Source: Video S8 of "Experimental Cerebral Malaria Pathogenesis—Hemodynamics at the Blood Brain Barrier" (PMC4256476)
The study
The authors use intravital confocal microscopy through a craniotomy in anaesthetised young CBA/CaJ mice to examine blood cells and vessel walls in the small vessels of the cerebral cortex. They compare mice infected with Plasmodium berghei ANKA (PbA), which can develop experimental cerebral malaria (ECM), with mice infected with P. yoelii 17XL, which develop very high parasitemia without neurological signs, and with uninfected controls.

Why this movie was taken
It is one of a set in which one leukocyte type at a time is labelled. It shows a cortical postcapillary venule in a PbA-infected mouse with ECM (imaged on day 6–8 of infection). CD4+ T cells are surface-labelled by intravenous PE-conjugated anti-CD4 (shown green). Intravenous Evans blue marks the vessel lumen (red); blood cells without the antibody label exclude the dye and appear dark. Single panel; the printed clock runs from 0 to 63.57 s over 40 frames, about 1.6 s apart. Scale bar 20 µm.

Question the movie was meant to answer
Are CD4+ T cells present in this venule during ECM, where are they, and how do they behave over about a minute?

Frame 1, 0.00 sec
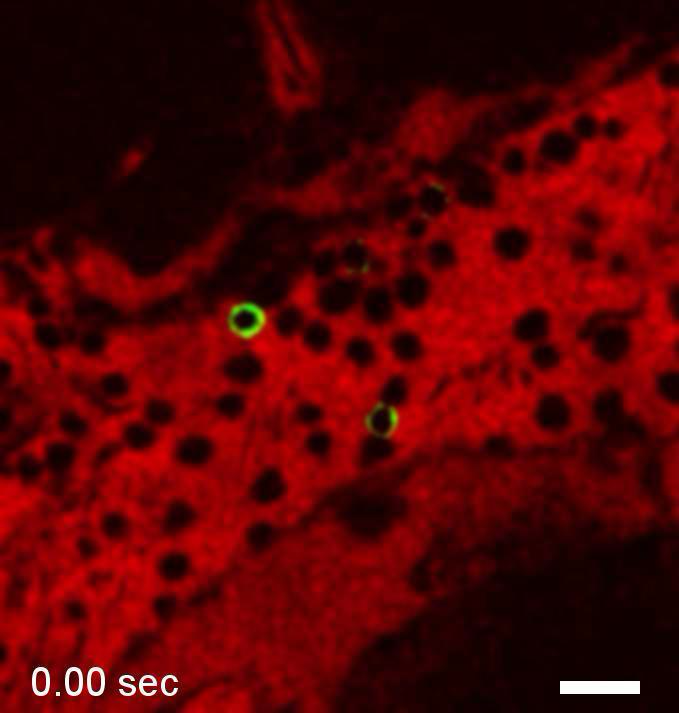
The system is a postcapillary venule of the cerebral cortex, the segment where leukocytes normally leave the flow. Inflamed endothelium catches passing cells with selectins, and integrins then hold them on ligands such as ICAM-1 and VCAM-1. In a healthy brain few leukocytes adhere here. In ECM, other work points to T cells as drivers of disease, with CD8+ cells as the main effectors; depleting CD4+ cells at day 4 did not change survival in one study (PMC5131904), so their part is probably smaller. The movie asks whether CD4+ cells are in this vessel, and whether they pass, roll, crawl or stay.

The venule is already crowded with leukocytes. Dozens of round cells, mostly about 5–9 µm across where the section cuts them, exclude Evans blue and are outlined sharply, which suggests they move little during the scan, while fast red cells probably blur into the grainy, streaked plasma. CD4+ cells are a small minority: one strongly ringed cell lies at the vessel margin and a weaker one sits among unlabelled cells near the opposite margin, with anti-CD4 confined to their surfaces. Two others carry only faint specks, so their identity is uncertain.

Dimmer Evans blue lies beyond dark lines along the vessel margins, possibly leakage into the perivascular space, as described for these venules in ECM (PMC3486917), though an adjoining or out-of-focus vessel could look similar. Whether the cells are truly arrested needs later frames.

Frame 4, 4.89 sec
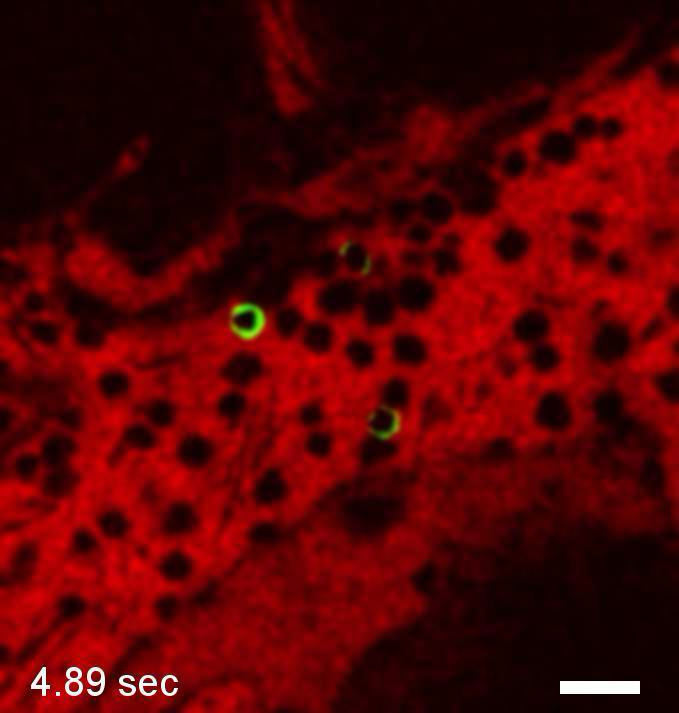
The venule is holding its leukocytes in place while blood still flows past them. Over about 5 s, the strongly labelled CD4+ cell at the margin and the weaker one near the opposite margin keep their positions to within about 1 µm, as do most unlabelled neighbours. Meanwhile, the dark streaks in the plasma between them rearrange in every frame, as expected of fast red cells. Rolling cells cover several µm per second even in severely inflamed ECM venules (PMC4102563), so these look firmly adherent, probably through integrins. Slow crawling would be too small to detect yet. The cells lying in mid-vessel probably stick to the wall just above or below the optical section.

One faintly specked cell keeps a patchy anti-CD4 rim, so it is probably a third CD4+ cell with little label in focus. The other loses its specks, leaving its identity unsupported; it moves about 2 µm in the first 1.6 s, but the unlabelled leukocytes beside it move the same way and then all stop. At 4.89 s a group of leukocytes at one end of the venule also jumps together by about 2 µm. Shared jumps like these point to the tissue moving rather than to crawling. No clear detachment is seen.

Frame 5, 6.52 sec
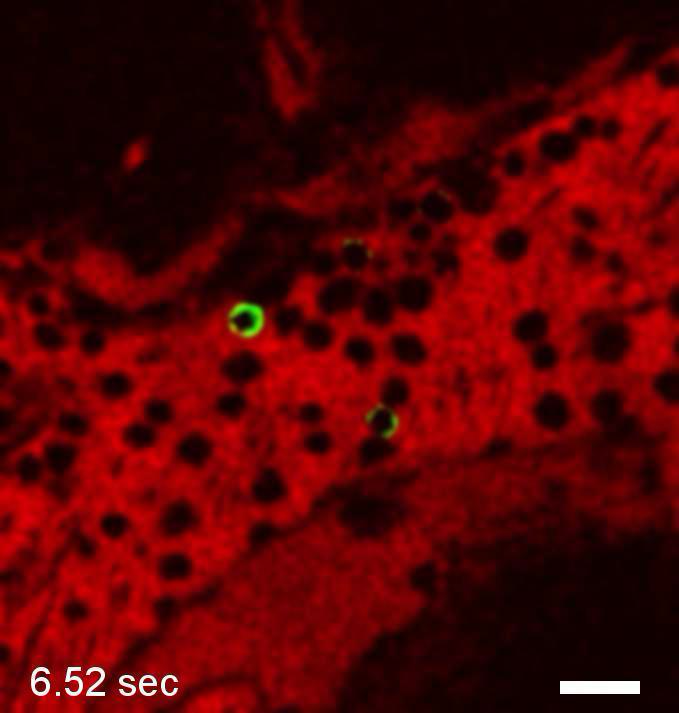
The CD4+ cells stay arrested. The two clearest ones, at opposite margins, have again moved by less than about 1 µm, and so have most unlabelled leukocytes in the middle of the venule. The third keeps only specks of anti-CD4 on its rim but has not left its place. The streaks in the plasma have rearranged again, so the cells are resisting flow that has not stopped.

At one end of the venule, where several leukocytes lie close together, the group of unlabelled cells that jumped at 4.89 s moves back by roughly 1.5–2.5 µm, almost exactly to where it lay before, and some cells sharpen. Independent crawling is unlikely to move neighbours together and then reverse within 1.6 s; the tissue probably shifted briefly with pulse or breathing, carrying its attached cells.

Faint specks on another cell near the margin are too weak to call it CD4+. No leukocyte is clearly seen detaching or crossing the wall.

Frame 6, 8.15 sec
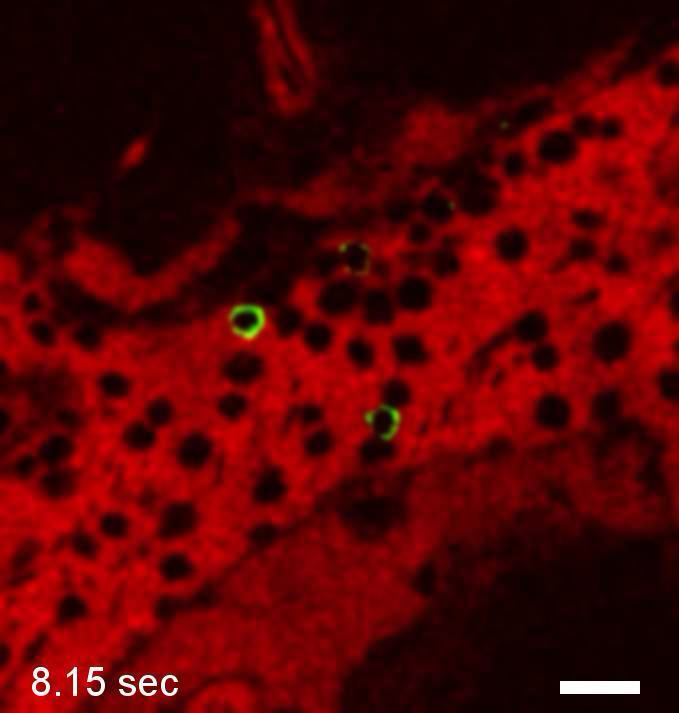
The three CD4+ cells hold their positions for another 1.6 s. All move by well under 1 µm, and dark streaks, probably passing red cells, appear in new places in the plasma beside stationary leukocytes. Arrest has therefore lasted about 8 s under flow, which argues against rolling, although slow crawling remains possible. The third cell now shows anti-CD4 around more of its rim, strengthening its identification. The weaker cell near the opposite margin also has a fuller but still uneven ring. Changes this fast probably reflect which part of the membrane lies in focus rather than new CD4 at the surface.

The unlabelled cells crowded at one end of the venule shift together again, by about 1.5–2.5 µm, to nearly the same places they took at 4.89 s. Within this group one cell sharpens while a neighbour fades, and cells slightly farther into the venule barely move. A jump that goes, reverses and repeats fits brief tissue movement, caught in only part of the scan, better than coordinated migration. No leukocyte clearly detaches or leaves the lumen.

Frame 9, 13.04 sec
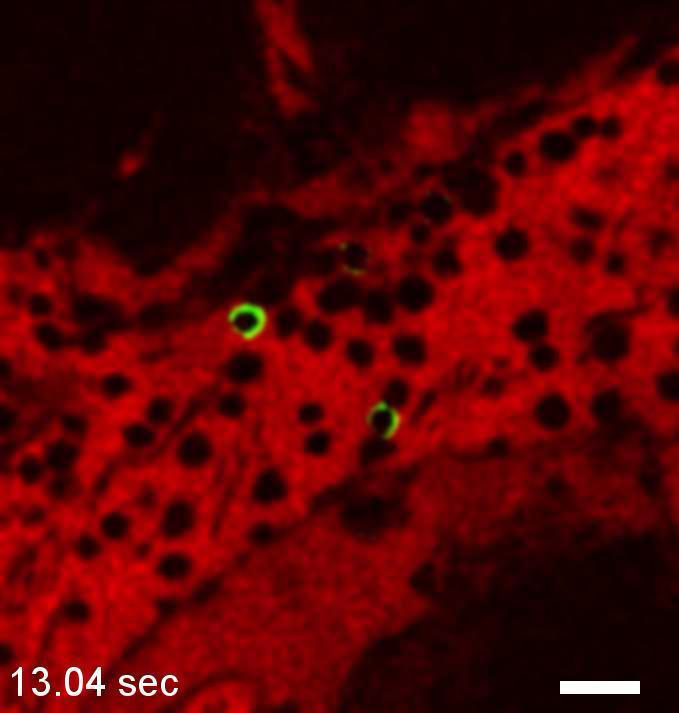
The venule keeps its CD4+ T cells arrested for a further 5 s, about 13 s in all. The three cells each stay within about 1 µm. A brisk crawl of 10–20 µm/min would have covered 2–4 µm by now, so it already looks unlikely, but slower crawling, such as the roughly 5–9 µm/min of CD8+ T cells in a companion ECM movie, would amount to only 1–2 µm and stays open. Long dark streaks, probably red cells, now thread between the stationary leukocytes, so blood still moves through the gaps left in the lumen.

Anti-CD4 on the two weaker cells waxes and wanes without any net trend. A further cell along the margin, specked before, now shows a faint partial rim, making it a possible fourth CD4+ cell.

The crowded end shifts back by roughly 1.5–2.5 µm early in the interval, then holds. In the last frame small vessels outside the venule also blur or fade, so the tissue as a whole probably moves through focus, carrying vessel wall and attached cells with it. No labelled cell detaches or leaves the lumen.

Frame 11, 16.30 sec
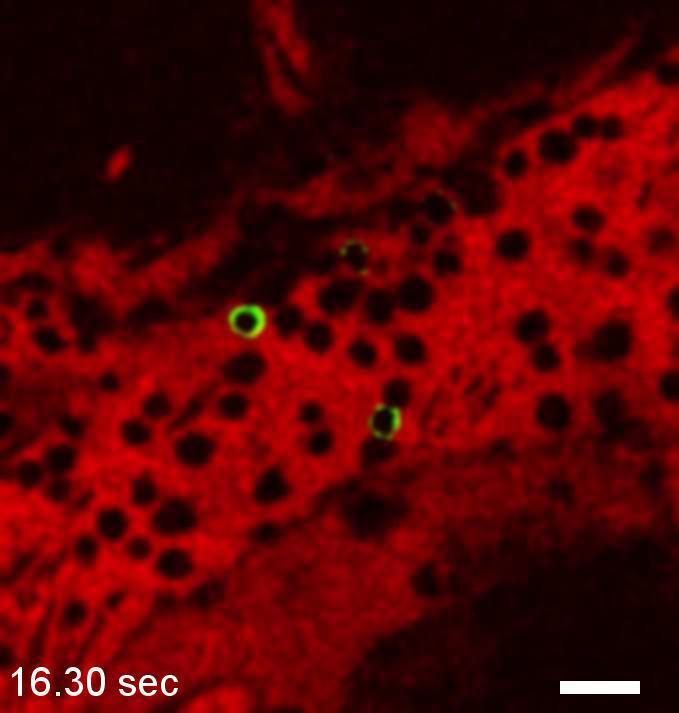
The CD4+ T cells remain arrested, now for about 16 s. The three identified cells again stay within about 1 µm, while dark streaks, probably red cells, change position in the gaps beside them. The weaker cell near the opposite margin shows a more complete anti-CD4 ring, and the third a beaded arc. The possible fourth cell along the margin keeps specks on its rim, modestly supporting its identity.

In the last 1.6 s the crowded end of the venule shifts by about 1–2 µm. Two small faint profiles there become distinct cells, and a large neighbour broadens, while another cell shrinks. These are probably leukocytes already attached at different depths, cut at a new level, rather than arrivals. A small vessel segment outside the venule brightens and shifts at the same time, strengthening the case for tissue movement. A single optical section therefore probably undercounts the adherent cells. No labelled cell detaches or crosses the wall.

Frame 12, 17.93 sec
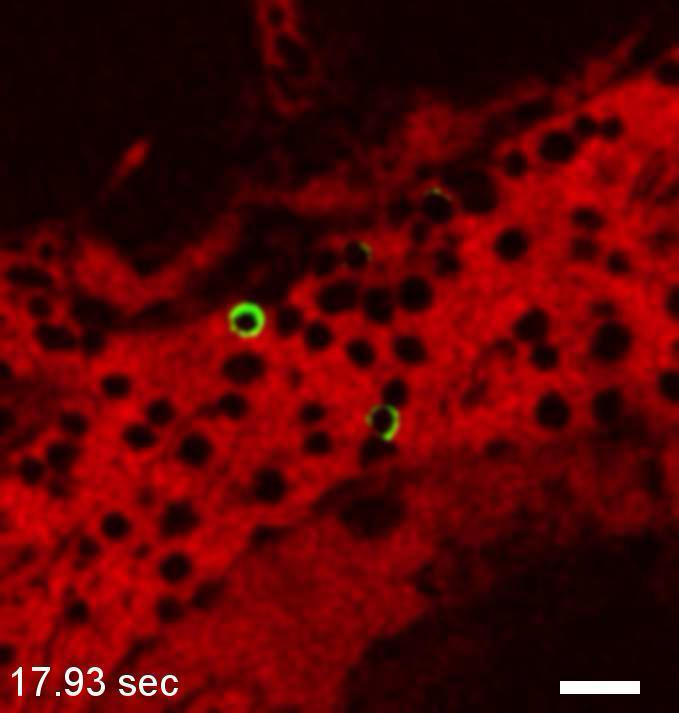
The CD4+ T cells stay arrested, now for about 18 s. All three move by well under 1 µm, while the dark streaks, probably red cells, change again: those at the crowded end break up and new ones appear at the opposite end. Steady crawling at 10-20 µm/min would by now have carried a cell 3-6 µm, so brisk crawling looks unlikely unless small shifts have added up unnoticed. The possible fourth cell now carries a continuous anti-CD4 arc, making it a probable CD4+ cell, while the third shows less rim.

At the crowded end, the unlabelled leukocytes shift together by about 1-2 µm. Two fade almost completely and a third dims, while another sharpens beside the margin. A small vessel outside lengthens and shifts too. This again fits tissue moving through focus, so the fading cells have probably left the optical section rather than detached. No labelled cell detaches or crosses the wall.

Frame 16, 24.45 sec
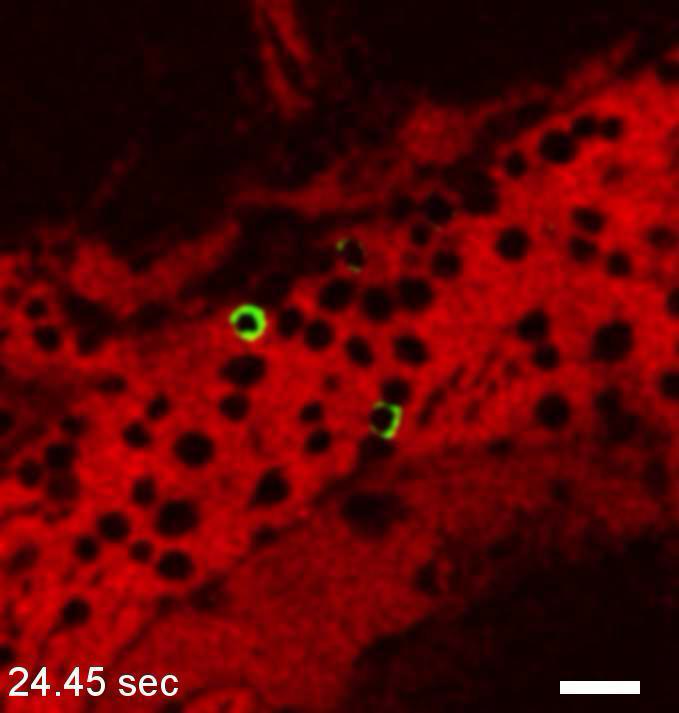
The venule still holds its CD4+ T cells, now for about 24 s. The two clearest stay within about 1 µm, and the patchier third within about 1-1.5 µm, a shift hard to separate from its changing outline. A steady crawl at 10-20 µm/min would have covered 4-8 µm by now, so firm arrest fits better. Long dark streaks, probably red cells, appear beside the weaker cell near the opposite margin, so it still faces flow. The probable fourth cell loses its anti-CD4 arc within about 3 s but stays put, so its identity is again only possible.

At the crowded end, two small, faint unlabelled profiles turn into distinct cells in the last 1.6 s, a larger neighbour broadens, and a small vessel outside dims. This repeats the change at 16.30 s, supporting the view that attached leukocytes moved out of focus and back rather than detaching. No labelled cell detaches or crosses the wall.

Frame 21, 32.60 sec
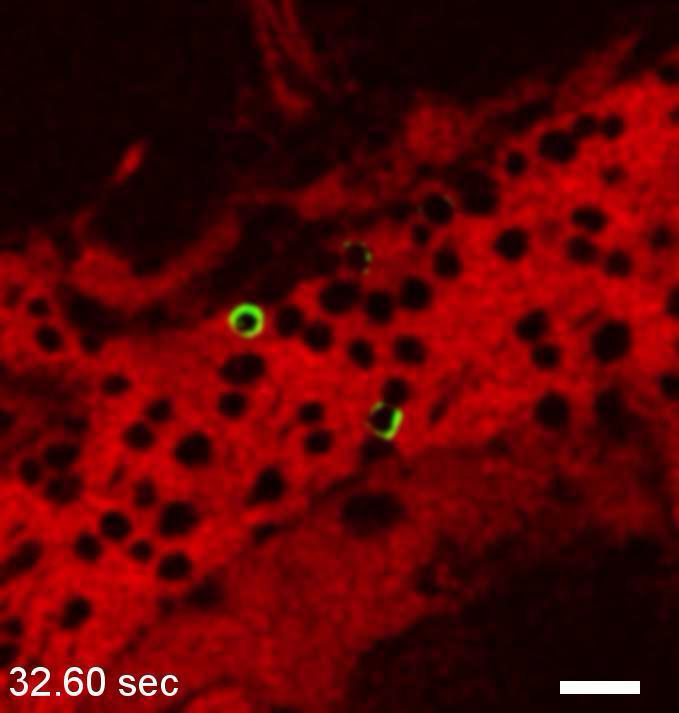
The CD4+ T cells remain arrested past the movie's midpoint, now for about 33 s. The two clearest stay within about 1 µm, although a steady crawl at 10-20 µm/min would have carried them 5-11 µm. The third shifts about 1 µm in the first 1.6 s, then stops. It moves back to where it lay before 24.45 s, and adjacent unlabelled neighbours move 0.5-1 µm the same way, so the tissue probably carried it. Streaks, probably red cells, still come and go beside all these stationary cells, so adhesion continues to hold against flow.

The possible fourth cell shows a clear anti-CD4 arc at 27.71-29.34 s and specks in the frames either side, making it a probable CD4+ cell again.

A small vessel segment outside the venule appears within the first 1.6 s and stays visible, so the brief displacement has ended. At the crowded end, however, part of the change now runs one way: a small faint leukocyte profile and an elongated one darken over several frames and do not fade back. Attached cells are probably entering the section as the tissue slowly drifts in depth, because no cell is seen travelling there. No labelled cell detaches or crosses the wall.

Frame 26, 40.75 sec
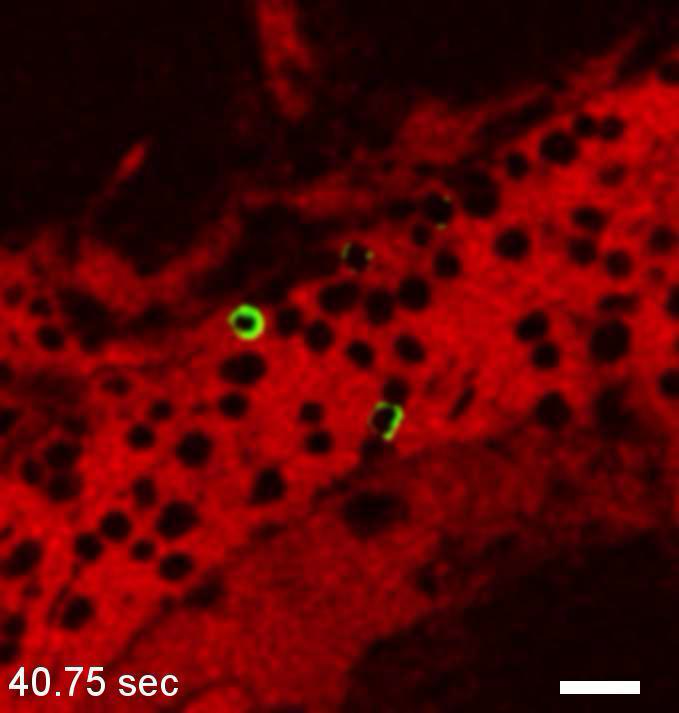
The CD4+ T cells stay arrested, now for about 41 s. The three identified cells remain within about 1 µm, although a steady crawl at 10-20 µm/min would have taken them 7-14 µm. The probable fourth cell also stays put with intermittent rim specks. Dark rods aligned with the venule, probably red cells, appear and vanish next to the weaker cell near the opposite margin, so flow persists beside it.

At 35.86 s, unlabelled leukocytes toward the other end of the venule, away from the crowded end, shift or sharpen, while one near the opposite margin almost disappears as the dark margin spreads inward. Most return by 37.49 s. This reversal supports tissue moving briefly through focus, not detachment. The same movement reveals a small mid-vessel cell with anti-CD4 specks. Faint specks persist there 1.6 s later, then only a dim shadow remains. It is possibly a fifth CD4+ cell attached just outside the section, so CD4+ cells may be undercounted too. At the crowded end the newly darkened profiles stay distinct, fitting a slow drift in depth beneath these brief jumps. No labelled cell is seen crossing the wall.

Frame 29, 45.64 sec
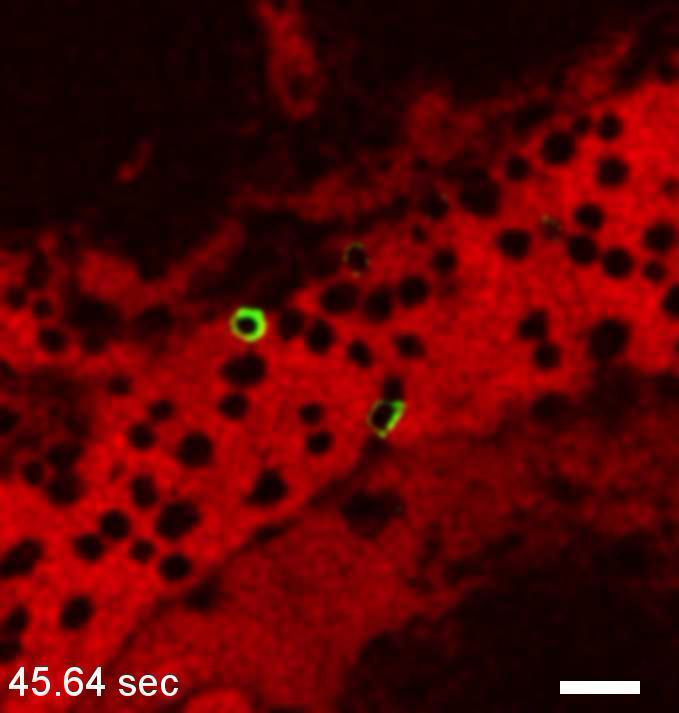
The CD4+ T cells stay arrested, now for about 46 s. The two clearest and the patchier third remain within about 1 µm, where a steady crawl at 10–20 µm/min would have covered 8–15 µm. The probable fourth also holds its place, apart from a shift of about 1 µm with its neighbours at the end, while its anti-CD4 specks come and go. Dark rods beside the weaker cell near the opposite margin break up and disappear within 5 s, as expected of red cells flowing past.

The tissue jumps twice. At 42.38 s leukocytes at the crowded end shift together by about 1 µm and return by 44.01 s. The change in the last 1.6 s is larger and resembles that at 35.86 s: faint unlabelled leukocytes toward the other end become distinct, one near the opposite margin nearly vanishes, and a small vessel outside dims. The tissue has probably returned to a similar depth, perhaps with breathing. Anti-CD4 specks reappear on a small mid-vessel profile, probably the same cell as before, which strengthens the case for a fifth CD4+ cell attached just outside the usual section. No labelled cell detaches or crosses the wall.

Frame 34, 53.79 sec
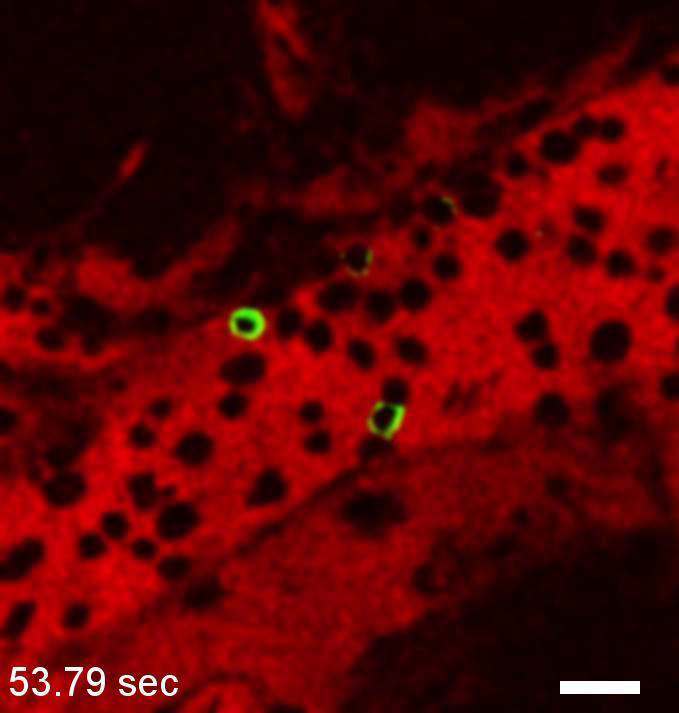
The venule keeps its CD4+ T cells arrested, now for about 54 s. The two clearest cells and the patchier third again stay within about 1 µm, where a steady crawl at 10-20 µm/min would have covered 9-18 µm. Clusters of dark streaks, probably red cells, appear in the plasma near the weaker cell at 48.90 s and again at the end, so its adhesion still resists flow. At the crowded end such streaks have become scarce. The section there has probably drifted toward the wall, into the layer of adherent cells that passing blood avoids, although locally slower flow cannot be excluded.

The probable fourth cell ends with a clearer anti-CD4 arc in its usual place. The fifth loses its specks at 47.27 s, then shows them in each later frame. Its dark body returns only at 52.16 s, when an unlabelled leukocyte near the opposite margin briefly fades. This third such coupling makes it a probable CD4+ cell attached at another depth.

Because the antibody was given intravenously, the labelled cells are most likely still luminal, though a leaky barrier could weaken that inference. No labelled cell detaches or crosses the wall.

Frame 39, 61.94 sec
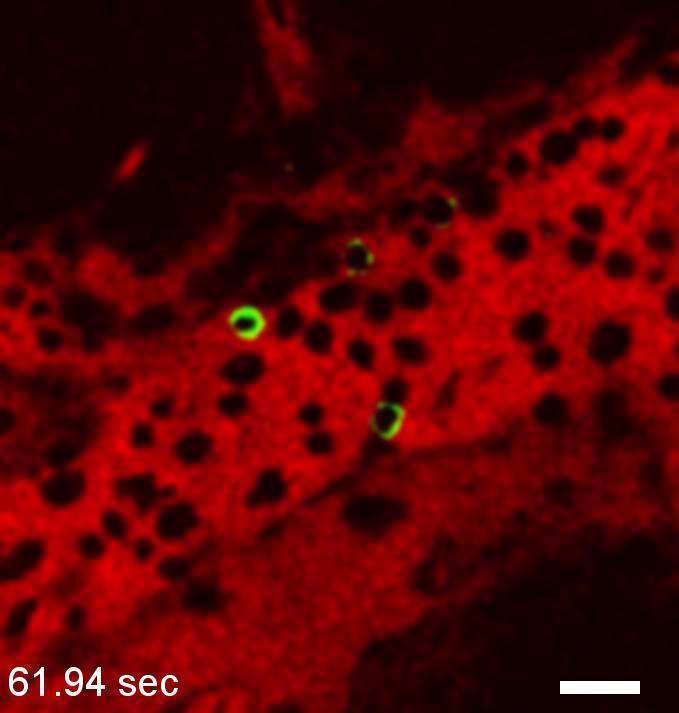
The CD4+ T cells remain arrested, now for about 62 s. The two clearest and the patchier third again stay within about 1 µm. A crawl at the 5-9 µm/min of CD8+ T cells in a companion ECM movie would have covered roughly 5-9 µm, so stable adhesion is well supported even against slow crawling. The third ends with a fuller beaded anti-CD4 ring, and the probable fourth keeps rim specks.

The fifth cell's dark body reappears at 58.68 s beside an anti-CD4 speck, just as the unlabelled leukocyte near the opposite margin fades and a small outside vessel dims. This fourth such coupling again fits an attached cell entering focus. Each jump disturbs only part of one scan, so it lasts under about 1.6 s, as a breath might; sampling this sparse cannot give the true rhythm.

At the crowded end one unlabelled leukocyte profile becomes irregular, with small side lobes, while cells along the wall there fade. The leukocyte may be spreading, or the slow drift may be bringing overlapping cells or platelets into the section.

Dark rods recur beside the weaker cell, changing shape between frames. They probably mark a preferred red-cell stream, although slow or briefly tethered red cells are possible. No labelled cell detaches or crosses the wall.

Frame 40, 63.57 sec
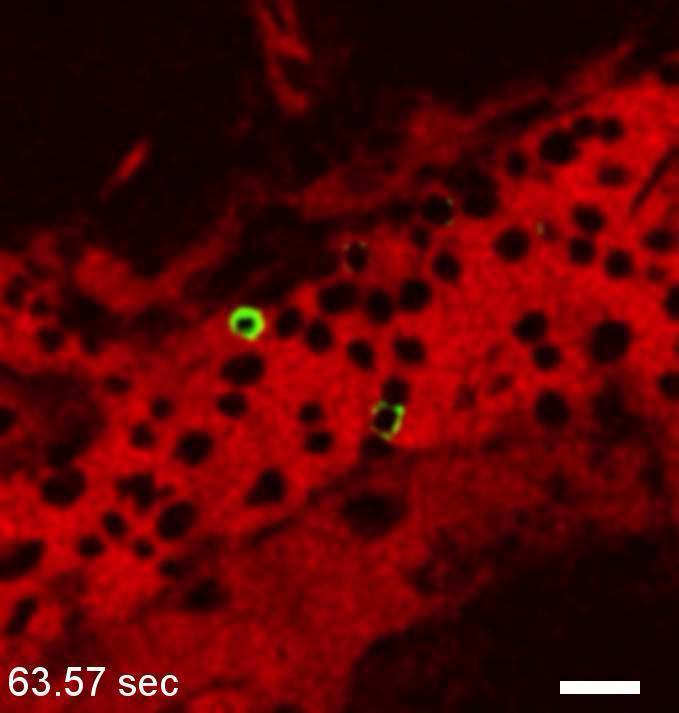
The venule ends the movie with its CD4+ T cells still arrested after about 64 s. The two clearest and the patchier third again move by less than about 1 µm, where even a crawl of 5-9 µm/min, as CD8+ T cells show in a companion ECM movie, would have covered 5-10 µm. The third loses most of its beaded ring within 1.6 s, while the fifth regains a speck beside its dim body, as expected of membrane passing through focus. Blood still flows: a thin dark streak about 20 µm long, probably a smeared red cell, appears at the end of the venule opposite the crowded one, and the rods near the weaker cell break into smaller profiles.

So CD4+ cells are present but few: three clear and two probable among dozens of unlabelled leukocytes, attached and probably luminal, with no crossing seen. The others probably include CD8+ T cells and myeloid cells; in another ECM study CD8+ cells outnumbered CD4+ cells about ninefold in the brain (PMC4102563). Together these adherent cells narrow the lumen, which could slow venous outflow and favour oedema (PMC4222339), though this movie measures neither.

